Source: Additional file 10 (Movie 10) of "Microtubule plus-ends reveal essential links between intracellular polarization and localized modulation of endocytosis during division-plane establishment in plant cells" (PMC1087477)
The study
The authors use live confocal time-lapse imaging of cultured tobacco BY-2 cells carrying fluorescent microtubule markers to follow microtubules, endocytic material and the division plane from the onset of mitosis to cytokinesis.

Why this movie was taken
It belongs to the observations on late division, when the phragmoplast (a plant-specific microtubule array) builds the cell plate that will separate the daughter cells. Green is GFP-AtEB1, which labels growing microtubule plus ends; red is FM4-64, a membrane and endocytic dye, here also marking the cell plate and the cell boundary. Three panels side by side: green, red, merge. No drug treatment is mentioned. The caption gives 2 min of real time, accelerated 60 times; no clock or scale bar is visible in the frames supplied. The printed 'Dhonukshe et al. 2004' is a credit.

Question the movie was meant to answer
During cytokinesis, where are growing microtubule plus ends found, and how do they, the phragmoplast and the cell plate behave over time relative to the cell boundary?

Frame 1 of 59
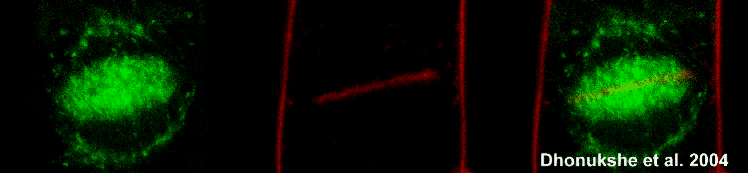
This is a tobacco BY-2 cell in cytokinesis, dividing its cytoplasm from the inside out. Its phragmoplast consists of two opposed sets of microtubules, known from other work to have their plus ends mostly toward the midplane. Vesicles travel along them and fuse there into a cell plate, which grows outward until it joins the parental membrane. Expansion normally requires new microtubules at the rim while older ones are lost from the centre. GFP-AtEB1 marks mainly growing plus ends, so it shows where polymerisation is active, although in dense mitotic arrays EB1 overlaps extensively with the microtubules themselves (maize, PMC10360171) and single ends cannot be separated here. FM4-64 marks the plate and the cell boundary. The movie asks where that growth occurs as the plate approaches the boundary.

The plate is already well formed but unattached: FM4-64 shows a continuous, oblique line with a gap at both ends, somewhat narrower on one side. EB1 fills the phragmoplast on both sides of the plate and is densest in its centre, so growing ends are not confined to the midline or the rim, and the centre has not cleared. The dark regions flanking the phragmoplast are probably the re-forming daughter nuclei. EB1 outlines the far side of one as a broad arc and of the other as a narrower cap, suggesting that microtubules are also growing around the nuclei and in the surrounding cytoplasm. A single frame cannot show their direction of growth.

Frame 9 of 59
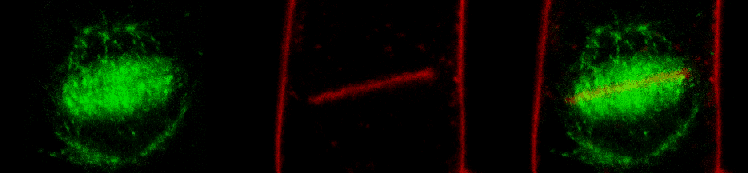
The microtubules around the daughter nuclei are turning over quickly, while the phragmoplast keeps its overall form. The opening frames hold a single image, so the visible change falls in only the last few. In that time EB1 spots beyond one nucleus give way to short streaks, some running from its far side toward the phragmoplast, and the spots near the other nucleus rearrange. This fits plus ends growing briefly and losing EB1 when they stall, probably along the nuclear surface, though individual ends cannot be followed between these frames, so direction is still open.

EB1 remains dense across the phragmoplast, including its centre, so polymerisation there continues. One plate end lies slightly nearer the boundary, but the other has not advanced and may have drawn back a little, which suggests a small shift of the plate more than outward growth. Both ends remain unattached. Faint FM4-64 spots in the cytoplasm are probably endosomes; none can be traced to the plate.

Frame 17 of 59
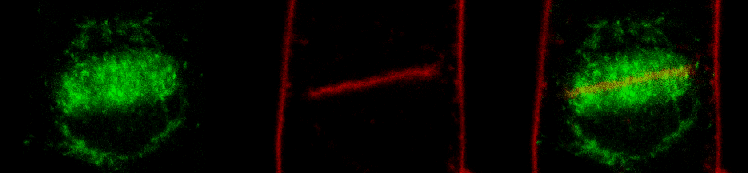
The plate and phragmoplast are beginning to turn as well as edging toward the nearer side wall. The plate end farther from its wall moves most along the cell axis, toward the nucleus with the narrow EB1 cap, with the rest of the plate following by less, so the tilt starts to fall. The caps of EB1 around the nuclei move slightly the same way, so the nuclei probably shift with the plate. The tip nearer its wall reaches slightly farther out and turns faint and ragged, as expected if newly delivered membrane is not yet consolidated. Both ends remain unattached. Faint FM4-64 patches lie between that tip and the wall, but none is seen to fuse with the plate. The plate's FM4-64 rises slightly while the side walls fade, so membrane is probably still accumulating in it.

EB1 becomes dimmer and grainier, but not evenly: the middle of the phragmoplast loses about a fifth of its signal while its flanks hold. Bleaching alone should dim both, so growth may be starting to shift outward, although focus could contribute and the centre is still well populated. EB1 overlaps the plate without concentrating there, so many ends are still growing away from the midplane. Around the nuclei, the spots and streaks keep rearranging, consistent with rapid turnover.

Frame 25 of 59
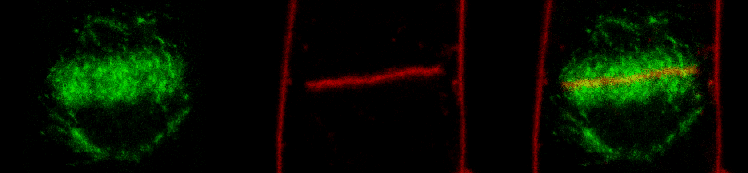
The phragmoplast and cell plate are swinging together toward a less oblique position, closer to perpendicular to the side walls. The plate end farther from its wall moves along the cell axis, the middle follows by about a third as much, and the other end rocks back briefly and then returns almost to its level, so the tilt falls by about a third. The side walls and a junction on one of them stay put, which rules out stage drift, and the plate also bends slightly. Microtubules or actin linking the phragmoplast to the cortex could steer it toward a marked division site, but no such pull is visible here.

The plate also lengthens a little at both ends, and the tip that was ragged is now sharper, consistent with consolidating membrane. FM4-64 in the plate brightens while the side walls do not, as expected if membrane continues to arrive. Both ends remain unattached. EB1 spreads outward with the plate; it still fills the centre but weakens there while the flanks hold or gain slightly, so growth is becoming more evenly distributed along the plate without the centre clearing. EB1 streaks now run beside the narrow-capped nucleus to the phragmoplast, and others splay from the broad arc around the second toward the cortex, placing growing ends where they could probe the space between plate and wall.

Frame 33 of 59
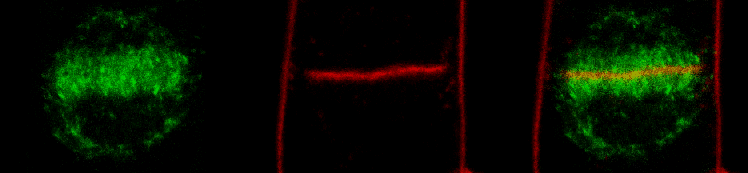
The plate and phragmoplast keep turning, so the correction of tilt is sustained. The plate end farther from its wall again does most of the moving along the cell axis, in small steps, while the other end holds nearly the same level, and the remaining tilt falls by about half. That half of the plate now lies almost perpendicular to the side walls and meets the other half at a shallow bend. The plate is therefore still flexible, and one side is probably being repositioned more strongly than the other. The EB1 cap around the nucleus ahead of the plate also moves farther along the axis, so the nucleus seems to travel with the plate instead of being approached by it.

Outward growth is slight and one-sided: the tip nearer its wall advances a little, toward persistent FM4-64 patches, and the other does not clearly advance. Both remain unattached, so reorientation precedes contact. FM4-64 keeps building up in the plate relative to the walls. EB1 still flanks the plate across its whole width, but a zone just off centre, next to the bend, loses signal fastest. The broad EB1 arc around one nucleus becomes patchier, and the streaks beside the other give way to scattered spots, consistent with short-lived growth there.

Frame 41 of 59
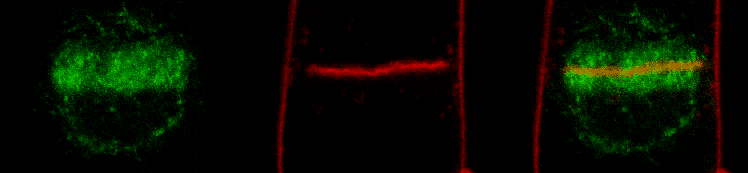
The phragmoplast and plate have largely stopped turning and now move together along the cell axis, toward the nucleus with the narrow EB1 cap. Both plate ends and the middle shift by a similar small amount, and the remaining tilt and bend persist while the side walls stay put. The EB1 arc behind the far nucleus follows in the same direction, so the plate, phragmoplast and nuclei are probably drifting as one assembly. The whole division apparatus is therefore still mobile, as expected while both plate ends remain unattached. Cytoskeletal links to the cortex could be drawing it toward a division site, but cytoplasmic movement could also carry it, and no link is resolved.

The plate gains little length, so repositioning outpaces expansion here. At the tip nearer its wall, however, faint FM4-64 now spans the remaining gap and persists, which is probably membrane patches crowding between plate and boundary; the solid plate still ends short of the wall. EB1 thins in a narrow, off-centre zone near the plate's bend, most clearly on the side toward which the plate moves. The zone recurs through the interval, so it may mark local loss of growing microtubules, although a change in focal plane could produce it. EB1 remains dense on either side, including the middle, so this is not yet central clearing. EB1 in the broad arc around the far nucleus weakens clearly.

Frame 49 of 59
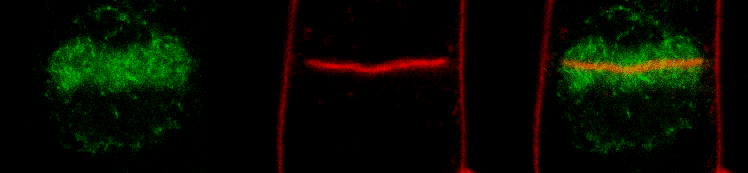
The plate's end farther from its wall swings again along the cell axis, toward the narrow-capped nucleus, so the turning noted as largely stopped was only pausing. That end moves quickest early in the interval and then slows. The middle follows later and less, and the opposite end barely moves. Both ends now lie at nearly the same level, leaving the plate as a shallow V with little overall tilt. A rigid rotation would not produce this shape, so the plate is probably being repositioned more strongly at its edge, perhaps through cytoskeletal links to the cortex, while its centre lags. The solid tips remain short of the wall and do not clearly advance, though faint FM4-64 still spans the narrower gap.

EB1 still fills the phragmoplast centre, but it now extends farther from the plate near both edges than in the middle, most clearly on the side toward which the plate moves. Since the middle has been losing EB1 faster than the flanks, this fits early shortening or loss of central microtubules, though the bent plate and adjacent nucleus could also shape it. EB1 around the opposite nucleus becomes sparser and patchier.

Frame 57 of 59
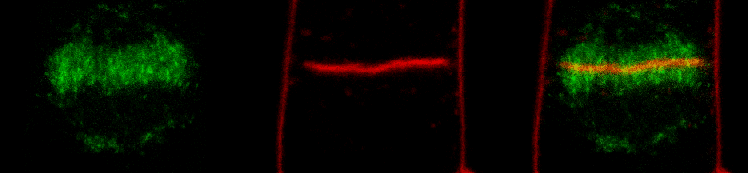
The plate and phragmoplast have nearly settled, now close to perpendicular to the side walls. What remains is a small rocking: the end nearer its wall moves a little farther along the axis and comes back, the other end drifts back slightly and its half flattens, while the bend holds its level. This could be relaxation of the flexible plate after its swing. The end farther from its wall also creeps outward and narrows its gap slightly, so expansion continues as turning stops. Both solid tips still end short of the wall, with faint FM4-64 persisting across the narrower gap, so the plate realigns here before any clear attachment.

EB1 still fills the phragmoplast on both sides of the plate, with short streaks now running roughly perpendicular to it, as expected if growing ends lie along the axially aligned microtubules. The middle loses more EB1 while one flank gains slightly, and a thin gap persists beside the bend. The middle band also stays shorter than the edges along the cell axis, which supports a gradual outward shift of growth without central clearing. EB1 fades around the nucleus ahead of the plate, consistent with changing local growth, though bleaching or focus could contribute.

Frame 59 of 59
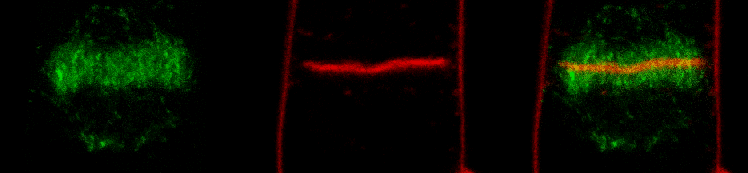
The plate holds its new, nearly perpendicular position as the recording ends: its shape and shallow bend barely change, and both solid tips still end short of the wall, with only faint FM4-64 across the narrower gap. The reorientation has therefore been completed, or at least paused, before clear attachment.

Microtubule growth continues around this steady plate. EB1 is present across the phragmoplast, but its middle remains weaker and shorter along the cell axis than its flanks, and the brightest EB1 lies near one plate tip. The thin gap beside the bend is slightly less distinct, too small a change in one step to read as refilling. EB1 around both nuclei stays sparse.

Overall, growing ends occupy the whole phragmoplast and the perinuclear cytoplasm, while their balance shifts from the centre toward the flanks and the plate corrects its tilt with modest expansion. The central array has not cleared. Cortical guidance through microtubules or actin remains plausible, but this movie does not resolve the force or the links.

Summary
This BY-2 cell builds its cell plate between two opposed phragmoplast microtubule sets, which in other work guide vesicles to the midplane. EB1 reports mainly where plus ends are growing. Times assume 2 min spread over the 40 distinct images, about 3 s apart; the opening image is held and later ones are repeated at intervals.

At 0 s the plate is oblique, about 15° from perpendicular to the side walls, and unattached. By about 25 s (frame 17) it has begun to turn and is slightly longer. By about 60 s (frame 33) most of the tilt is gone: the end farther from its wall has swung along the cell axis while the walls stayed still. By about 100 s (frame 49) the plate is a shallow V, and it then rocks slightly and settles at about 5° by 2 min.

The plate also travels along the axis by about a tenth of the cell's width. The EB1 caps around both nuclei travel the same way, so plate, phragmoplast and nuclei drift together inside a stationary wall. The plate lengthens by about a seventh, mostly before frame 33, and each gap roughly halves. The solid tips remain short of the wall, but from about frame 37 faint FM4-64 spans the narrower gap. EB1 stays throughout the phragmoplast, while its balance moves from the centre toward the flanks.

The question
Mostly answered. Growing plus ends lie throughout the phragmoplast, on both sides of the plate and in its centre, and around the daughter nuclei (frames 1, 17, 33, 49, 59). They are not confined to the midline or leading edge, but they become relatively fewer in the centre: EB1 there falls by more than half while the zones over the plate's ends hold nearly level, so uniform bleaching cannot explain it. The phragmoplast and plate turn together, from clearly oblique to nearly perpendicular to the side walls (frames 1 to 49), then stabilise (frame 59). Realignment therefore precedes clear attachment.

The movie does not show individual growth directions, certain contact with the boundary, a marked division site or the source of force. EB1 near the cortex permits microtubule guidance but does not demonstrate it. In moss and tobacco BY-2 cells, myosin VIII lies at the phragmoplast midzone and the cortical division site, and is proposed with actin to steer expansion (PMC4171706), so actin is an equally possible link.

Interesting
1. The plate bends as it turns, its edges ending ahead of its middle, while the nuclei move with it. Edge-directed pulling could cause the bend and a pull or flow acting on the whole assembly could cause the drift. The movements are clear; the causes are uncertain. Laser-cutting the links at one edge, or depolymerising actin or microtubules separately, would test them.

2. The phragmoplast changes from an oval, longest and densest in the middle, to a wider, flatter band whose middle is shorter than its edges (frames 1 and 59). This could be the early part of the disk-to-ring transition described in Arabidopsis (PMC11074315), with central microtubules shortening before they disappear. I am fairly sure of the redistribution, less of the cause, since focus or orientation could contribute. Three-dimensional imaging of tubulin with EB1 would help.

3. FM4-64 in the plate nearly doubles between frames 9 and 59 while the side walls fade by about a third, so the plate gains dye steadily relative to the boundary. Membrane is probably still being added. In Arabidopsis both newly made and endocytosed proteins reach the division plane (PMC3979144), so the source cannot be told here; no patch is seen fusing, and focus or dye redistribution could contribute. Photobleaching the plate and measuring recovery, with and without endocytosis inhibition, would test delivery.

